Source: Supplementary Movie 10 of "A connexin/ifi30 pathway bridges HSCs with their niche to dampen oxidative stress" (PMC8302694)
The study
The authors use living zebrafish embryos to study how blood stem and progenitor cells (HSPCs) interact with the caudal hematopoietic tissue (CHT), a temporary niche in the tail, and how connexin channels (gap junctions) and oxidative stress bear on this.

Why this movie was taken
It is the treated half of a pair; Movie 9 is the non-treated control. A kdrl:mCherry;cmyb:GFP embryo is imaged during treatment with heptanol, a gap junction blocker (the study uses 50 µM). Red (kdrl:mCherry) marks endothelial cells; green (cmyb:GFP) marks HSPCs. Single panel: confocal maximum intensity projection of the CHT, oriented horizontally, 20x objective, 7 µm z-steps, GFP background subtracted, drift corrected where needed. Stated timing is about 41 to 48 hours post fertilization, one frame every 10 min for 7 h; the file has 37 frames, fewer than that implies, and no printed clock, so exact frame times are uncertain. Scale bar 20 µm.

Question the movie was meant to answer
How do the number, position and appearance of the green cells in the CHT behave over time during heptanol treatment?

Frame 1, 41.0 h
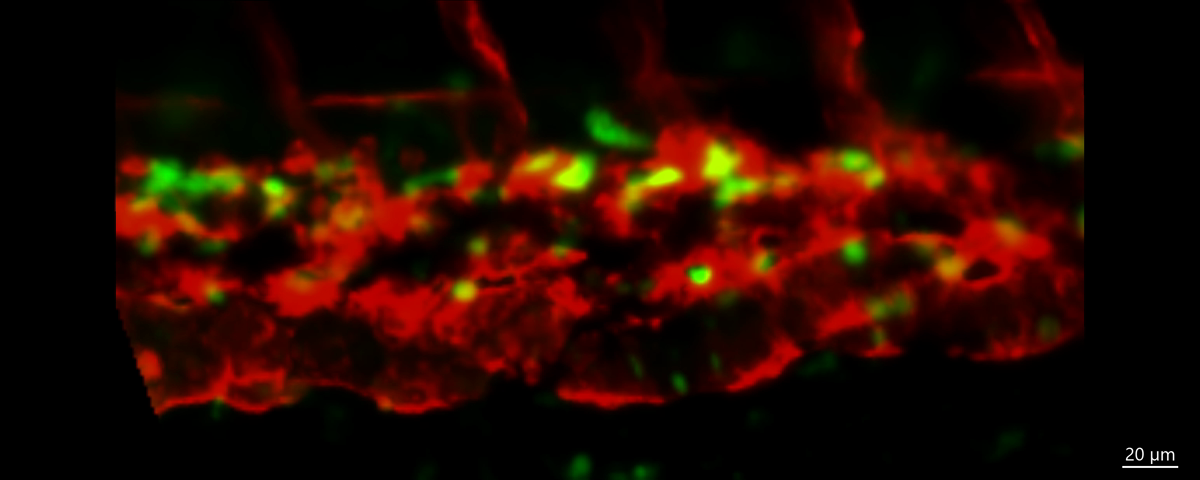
The caudal hematopoietic tissue is the tail niche where blood stem and progenitor cells (HSPCs) settle and expand. From other work, HSPCs bud from the floor of the dorsal aorta, enter the circulation, lodge in the venous plexus beneath the caudal artery, and are held there by endothelial and stromal cells before moving on to thymus and kidney. Here kdrl:mCherry outlines that plumbing: intersegmental vessels rise dorsally from the axial vessels, and below lies a plexus of branching sinusoids around dark gaps, which probably hold unlabelled stroma or out-of-plane lumens.

The niche is already seeded. Bright cmyb:GFP cells cluster along its dorsal side, with scattered round cells lodged deeper against the plexus walls. Some carry both markers, perhaps mCherry inherited from their endothelial origin, though projection can also overlay separate cells. The elongated GFP cells along the dorsal edge, and the faint ones ventral to the vessels, may not be HSPCs.

Heptanol should close connexin channels between cells, though it is not specific to them. In mouse marrow stressed by chemotherapy, HSPCs use connexin 43 to pass reactive oxygen species to stroma (PMC7038046), and in zebrafish lacking connexin 41.8, HSPCs die of oxidative damage while expanding in this tissue (PMC12381925). Blockade could therefore leave these cells oxidatively stressed. The test is whether they persist, divide, leave or die; one frame cannot yet show any drug effect.

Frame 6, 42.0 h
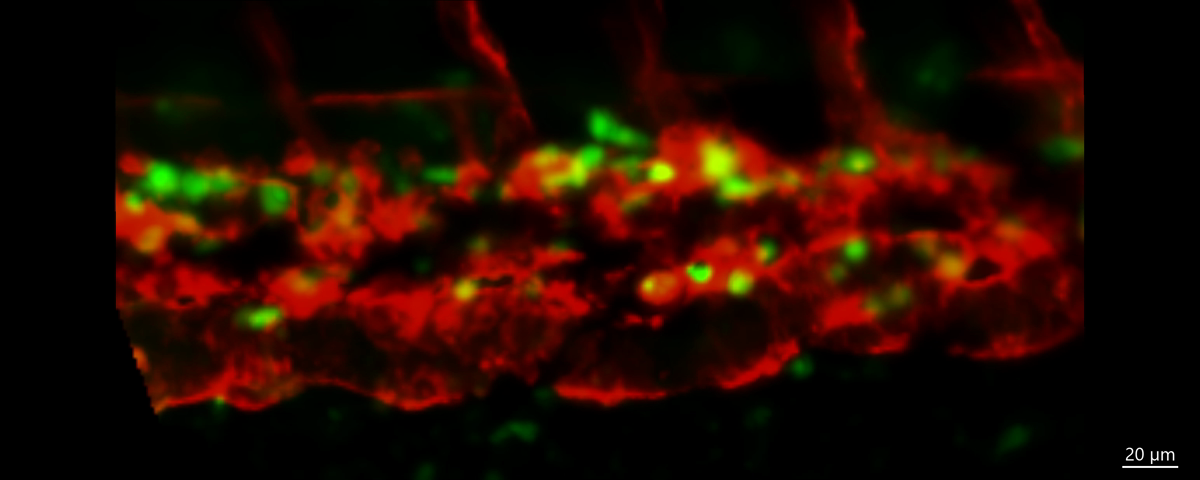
HSPCs are still arriving and moving through the niche, with no obvious net loss in this first hour. One GFP cell travels along the ventral face of the plexus, at the edge of the large venous lumen, covering roughly 20 µm per frame and changing between round and elongated. An earlier cell takes a similar course and apparently leaves the field. Free-flowing blood would carry a cell away in seconds, so these are probably crawling or rolling on endothelium. If anterior is to the left, as the slant of the intersegmental vessels suggests, they move with venous flow.

Two more cells appear beside the stationary bright HSPC mid-plexus, probably lodging there; division is not resolved. One is a round, mCherry-rich body with weak GFP, perhaps a recent endothelial derivative or a dying cell.

Along the dorsal side, some irregular or elongated cells round up, and one loses mCherry overlap, consistent with detaching from the vessel wall. None of this yet separates drug effect from normal traffic.

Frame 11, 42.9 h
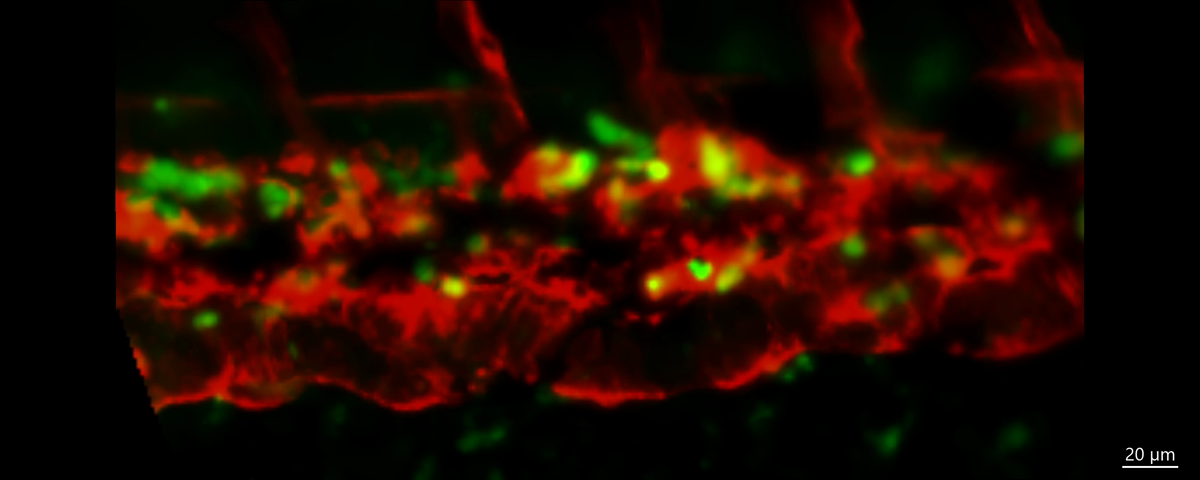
HSPCs are both passing through the niche and being retained in it. Along the upper wall of the ventral venous lumen, one GFP cell moves about 13, then 24 µm per frame and is gone from the field by 42.6 h. A second, which appears behind it at 42.2 h, slows from about 10 to 5 µm per frame and remains in view. Stronger adhesion to endothelium would explain the braking. Slower local flow is an alternative, but a third, dimmer double-labelled cell follows along the same wall from 42.4 h at about 13–19 µm per frame, so cells close together are moving at different speeds.

Mid-plexus, the bright HSPC stays put and its right-hand neighbour persists but elongates. A dimmer GFP cell just beyond that neighbour, present since 41.0 h, fades from view by about 42.6 h; it left or shifted in depth. The round mCherry-rich body gives way to a compact, double-labelled focus, which could mean contraction, rotation or death.

In the dorsal cluster, a stationary GFP cell lies against an mCherry-positive arc, perhaps endothelium cupping it. Ventral to the vessels, one GFP object becomes several puncta, possibly a fragmenting cell but not clearly an HSPC. The resident population shows no obvious net loss, so a heptanol effect remains unproven.

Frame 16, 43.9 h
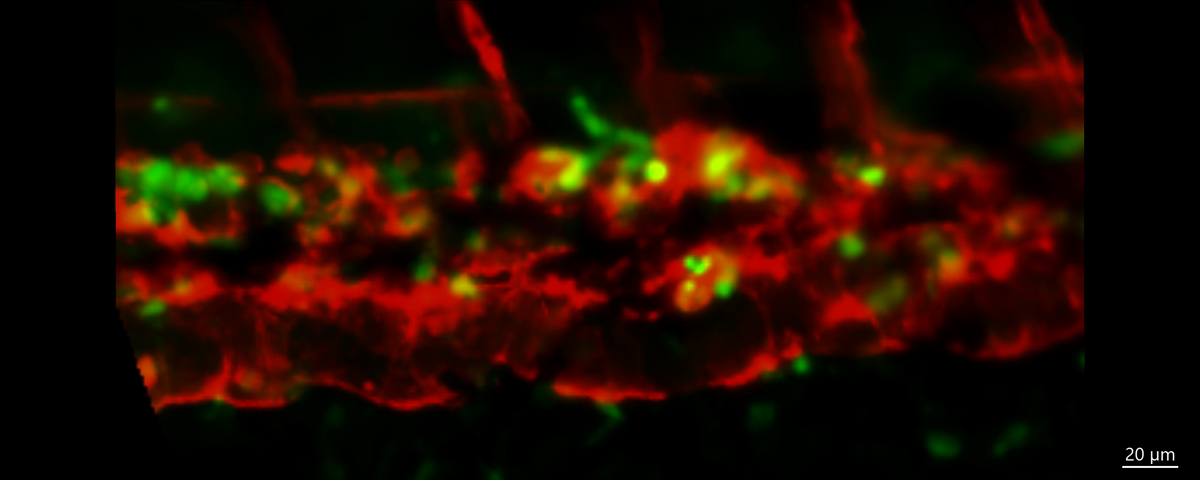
HSPCs remain in the niche, and one now looks lodged. The cell braking along the upper wall of the venous lumen slows from about 7 to 1–2 µm per frame against mCherry-positive endothelium. This strengthens the case for adhesion, though slow local flow could contribute. The dimmer follower reaches it at 43.3 h, so the elongated outline at 43.7 h may be two cells in contact.

Mid-plexus, an mCherry-positive lobe bulges toward the venous lumen from 43.3 h, between the bright HSPC and the double-labelled focus at the tip of the cluster. By 43.9 h it is a round body about 14 µm across that holds GFP puncta. The tip focus is still separate at 43.5 h, so it did not simply swell into this body, though it may have moved into it. The right-hand neighbour bends into a crescent against the cluster. Endothelial cells form pockets around lodged HSPCs in this tissue (PMC9391045), so this may be niche assembly; however, the bright HSPC becomes lobed and the round body contains puncta, so division, death or engulfment remain possible.

Dorsally, an elongated GFP cell extends a thin process away from the vessels, perhaps as a migrating myeloid cell. The GFP puncta at the ventral vessel border gather into a compact object, weakening the earlier fragmentation reading. The dorsal cluster persists, without clear heptanol-linked loss.

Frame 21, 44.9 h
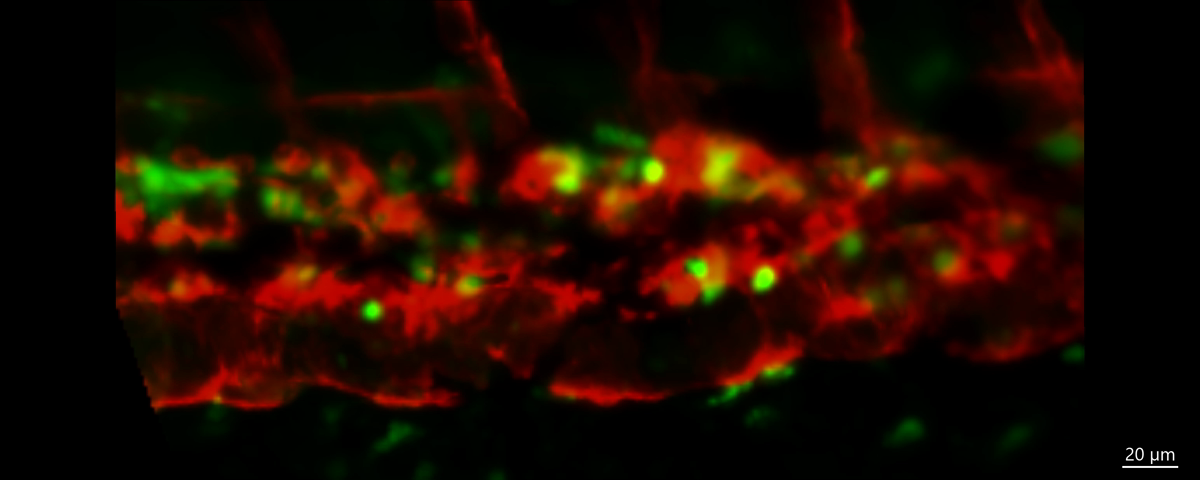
The niche is exchanging cells through the blood. Two compact, bright GFP cells appear within the last frame, one under the upper wall of the venous lumen and one beside the mid-plexus cluster. The first has no visible precursor; the second could be a dim cell seen about 20 µm away in the lumen at 44.7 h. That abruptness suggests delivery by flow, so heptanol has not stopped apparent arrivals; whether they lodge is not yet known.

Retention looks reversible: the slowed cell I called lodged barely moves until 44.5 h, shifts toward the field edge, then is gone. Leaving is likelier than death because no fragments appear, though it could also have moved out of view.

The bright mid-plexus HSPC and its neighbour persist without resolved division, while the adjoining mCherry-rich lobe loses its distinct GFP puncta but still bulges beside them. Toward the presumed anterior, the niche itself changes: an mCherry-positive strand that bridged the dorsal vessels and the mid-plexus has progressively withdrawn since about 42.4 h and is now largely gone, perhaps a retracting or pruned vessel.

Dorsally, the apparent process from the elongated cell separates, rounds up and travels away at about 1 µm/min. It was probably a separate crawling cell, perhaps myeloid. Other elongated GFP cells flatten along the outer ventral vein wall. The dorsal cluster is still populated, but its GFP-positive area is now roughly a tenth below its starting value, the first sign of thinning; departure, rounding up or death could each cause it.

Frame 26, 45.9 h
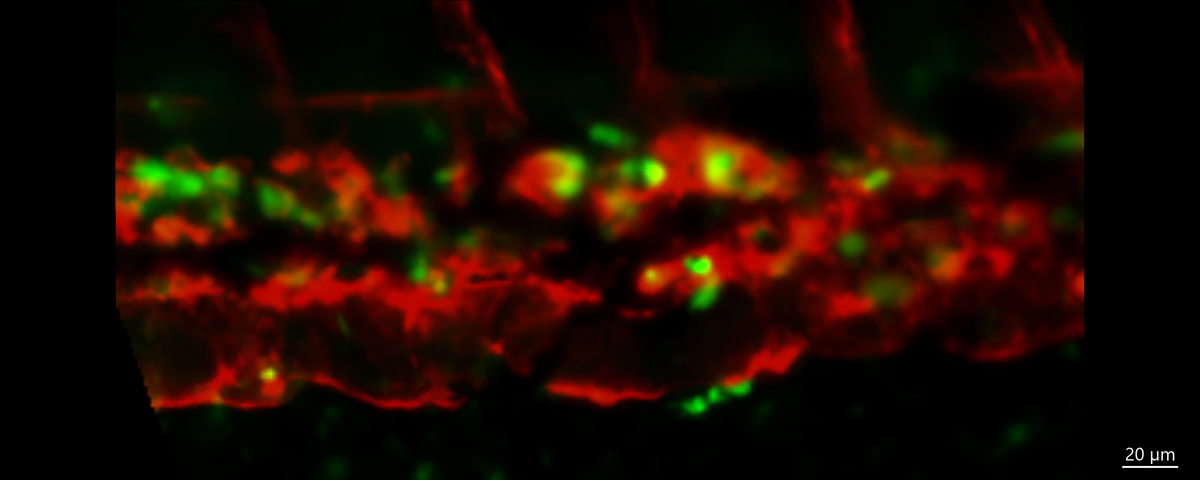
HSPCs reach this niche more readily than they stay in it. Both bright cells that appeared at 44.9 h are gone by 45.1 h, with no debris, so blood flow probably carried them on after brief contact. Even long residence is unsettled: toward the presumed anterior, a double-labelled cell held on the mid-plexus wall since 41.0 h is missing at 45.7 h, and at 45.9 h a similar one lies about 11 µm further forward, against a dimmer GFP neighbour. Either it moved through another depth or one cell replaced another. This movie alone cannot make that a heptanol defect in adhesion.

By 45.5 h, a rounded mCherry-rich body with a small GFP focus beside it sits on the floor of the venous lumen and stays near there through 45.9 h, the focus shifting around it. A similar focus at the tip of the mid-plexus cluster comes and goes, then lies in a rounded mCherry-positive body. These could be HSPCs retaining endothelial mCherry, or dying or engulfed cells; the compact GFP makes stress-induced death worth considering, but no cell is seen breaking up.

The bright mid-plexus HSPC remains anchored while its neighbour changes shape along the lumen. Outside the ventral wall, elongated GFP cells creep roughly 15 µm and draw into a beaded chain, more like crawling myeloid cells than circulating HSPCs. The dorsal cluster persists but is thinner than at the start.

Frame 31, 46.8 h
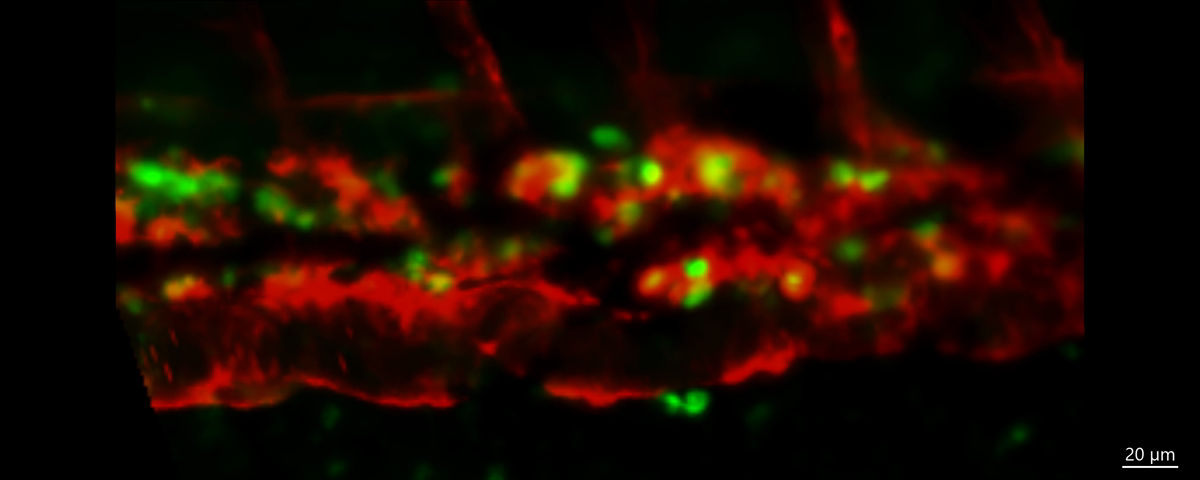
HSPC traffic now includes large double-labelled cells carried or rolling through the plexus in the direction of venous flow. One enters from the tail side at about 46.1 h and moves little until 46.4 h, when it is about 28 µm long, nearly twice its earlier length, so it may already be two cells. At 46.6 h two bodies lie about 45 and 70 µm further on, and at 46.8 h one reaches the mid-plexus cluster. This stop-and-go travel suggests intermittent endothelial contact. One cell recorded twice as it moved during the stack could also give two bodies. Travel as intact bodies favours HSPCs retaining endothelial mCherry, though phagocytes carrying GFP remain possible.

A separate GFP cell moves along the venous roof from 46.4 h at about 11–14 µm per frame and leaves the field after 46.8 h, the pace of the earlier roof cells, so this route is still in use. The body on the venous floor wanders, shows several GFP foci at 46.6 h and is gone by 46.8 h, so it left or died.

Dorsally, a faint neighbour brightens beside a persistent GFP cell, more like movement into view than division. The mid-plexus HSPC stays anchored, and the ventral GFP chain contracts into a compact pair. The dorsal cluster is still populated, with its GFP-positive area about 15% below the start and no further clear drop over this hour.

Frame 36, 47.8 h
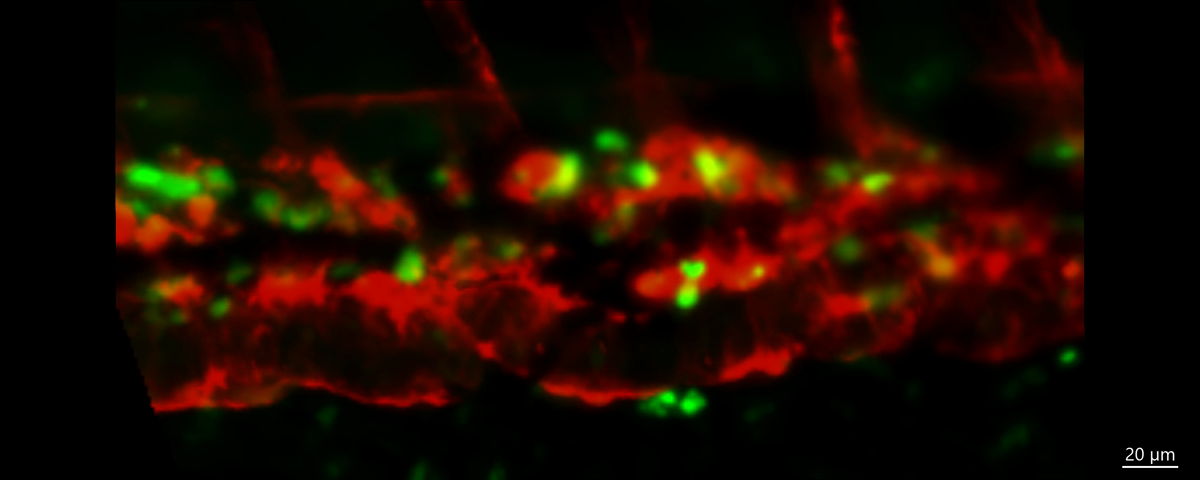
HSPCs remain anchored in the mid-plexus while a double-labelled body changes beside them. At 46.8 h this body is a rounded mCherry shell around GFP; by 47.0 h it has flattened against the plexus and lost its separate outline. Its GFP gathers into a compact focus, brightest at 47.0 h, and the summed signal is about a third lower by 47.8 h. This weakens my earlier preference for an intact HSPC retaining endothelial mCherry. A dying cell, or a phagocyte or endothelial cell holding GFP debris, now fits at least as well, although spreading on endothelium would also flatten it. No engulfment or break-up is seen.

A second change comes on the mid-plexus wall toward the presumed anterior. The double-labelled cell touching a GFP neighbour is no longer separate at 47.4 h, when GFP at the site drops by about a quarter; the neighbour then brightens and gains mCherry overlap. The double-labelled cell may have left, or slid over or behind its neighbour. Fusion or uptake is possible but not shown.

The cell beside the bright HSPC stretches along the lumen, then rounds up at 47.8 h as the bright HSPC becomes notched. That could precede division, but one frame cannot show it. Beneath the venous roof, a GFP cell appears at 47.4 h and by 47.8 h has shifted about 6 µm toward the roof and slightly against the presumed flow, as an adherent cell would. The dorsal cluster stays populated but reduced.

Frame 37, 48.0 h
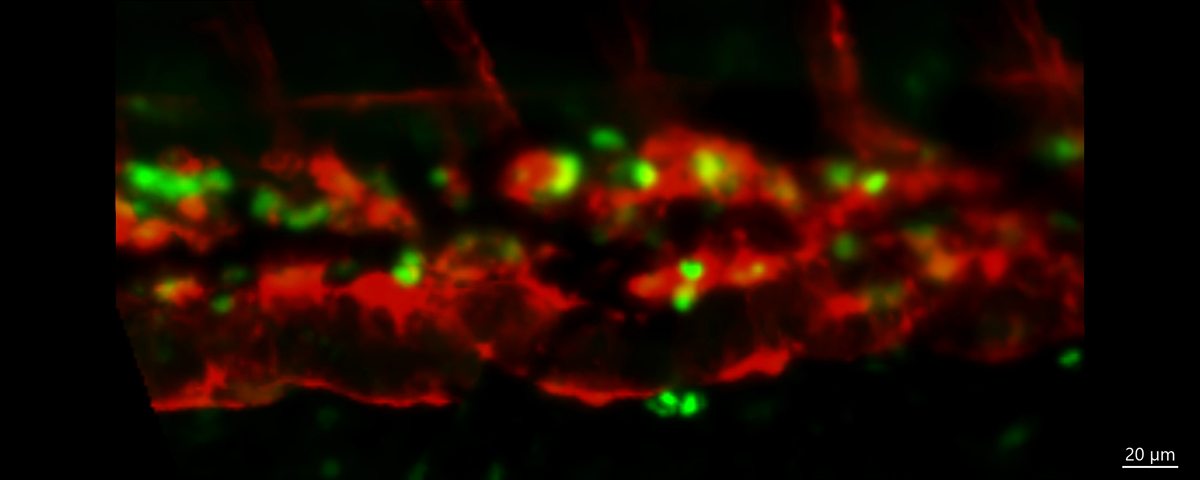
Lodged HSPCs remain in place as the movie ends, and the suspected division has not happened. The bright mid-plexus HSPC is still one compact body with a shallower notch, and its neighbour stretches again, its GFP-bright end toward the venous lumen and its upper part overlapping mCherry. This weakens my pre-division reading; shape change by a cell tethered to endothelium fits better.

The GFP focus in the flattened mCherry-positive region dims further, so its origin as debris or a spreading cell is unresolved. On the wall toward the presumed anterior, the brightened GFP neighbour is now two-lobed and at its brightest, which two overlapping cells or one cell changing shape would explain. The cell beneath the venous roof is still there, consistent with short-term lodging. Outside the ventral vein wall, the GFP pair stays together about 8 µm apart, probably as motile myeloid cells.

Over seven hours, this niche kept receiving, releasing and retaining cells, and heptanol has not visibly emptied it. The dorsal cluster nevertheless ends with about a fifth less GFP-positive area than it began with, mostly in its middle stretch, while GFP in the plexus has not fallen. That could reflect departure, compaction, lower reporter level or some death; telling these apart needs cell counts, replicate controls and a death marker.

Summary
The caudal hematopoietic tissue holds HSPCs against endothelium while the circulation brings others in and carries some away. At 41.0 h, cmyb:GFP cells already lined its dorsal side and dotted the venous plexus. From 41.2 h, individual cells moved along the venous roof toward the presumed anterior, often 10–24 µm per frame. One slowed to 1–2 µm per frame, then disappeared after 44.5 h, so its arrest was probably reversible. Two bright cells appeared at 44.9 h and were gone by 45.1 h, most simply carried off by flow. Double-labelled bodies moved in stops and starts around 46.1–46.8 h; one beside the mid-plexus HSPCs flattened by 47.0 h, its fate unresolved. The bright mid-plexus HSPC stayed anchored through 48.0 h, while its neighbour, which arrived early, repeatedly changed shape. Neither visibly divided. The dorsal cluster persisted but thinned after about 44 h, with some elongated cells becoming rounder. Other GFP cells, probably myeloid, crawled outside the ventral vein.

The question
This movie answers the question partly. GFP-positive cells do not disappear, but they do not increase either. Along the dorsal side, GFP-positive area is steady to about 44 h and ends about a fifth lower (14–25%, depending on threshold); the middle stretch loses most and the anterior end none, so uniform bleaching does not explain it. GFP in the plexus does not fall. In the untreated embryo of Movie 9, measured the same way, dorsal area falls only 4–8%. That direction fits reduced retention, expansion or survival under heptanol, but it is one embryo each, and automated dorsal cell counts drift down in both. Positions combine stable residence (the mid-plexus HSPC, 41.0–48.0 h) with brief visits (44.9 h). Cells change between round and elongated. No division or break-up of an HSPC is resolved. The control also shows cells passing through the vein, a cell anchored mid-plexus, a double-labelled body and GFP cells outside the ventral wall, so none of these is itself a drug effect. Replicates, cell counts, and division and death markers are needed.

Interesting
1. At 46.8 h, an mCherry-positive shell surrounds GFP beside the anchored HSPCs, then flattens by 47.0 h as its GFP condenses and dims. It could be an HSPC spreading, or a phagocyte or endothelial cell holding HSPC debris. In other zebrafish work, macrophages in this tissue contact HSPCs and either take up part of them or engulf them whole (PMC9524573). I am unsure which applies. Faster, thinner optical sections with a macrophage marker and Annexin V would help.

2. The plexus itself remodels: toward the presumed anterior, an mCherry-positive strand bridging the dark space between dorsal and mid-plexus vessels withdraws from about 42.4 h and is largely gone by 44.9 h, while nearby plexus keeps its signal. Vessel pruning or lumen reshaping could alter where HSPCs lodge; a change in depth could mimic it. Confidence in the loss is high, in its cause low. Membrane-labelled endothelium and angiography, with and without heptanol, would test it.

3. On the mid-plexus wall toward the presumed anterior, a double-labelled cell and a dimmer GFP cell, about 16 µm apart at 44.7 h, lie in contact from 45.9 h. By 47.4 h only one object is resolved, which brightens and becomes two-lobed by 48.0 h. Overlap, departure of one cell, or uptake could explain it. Thin sections with separate nuclear labels would tell.

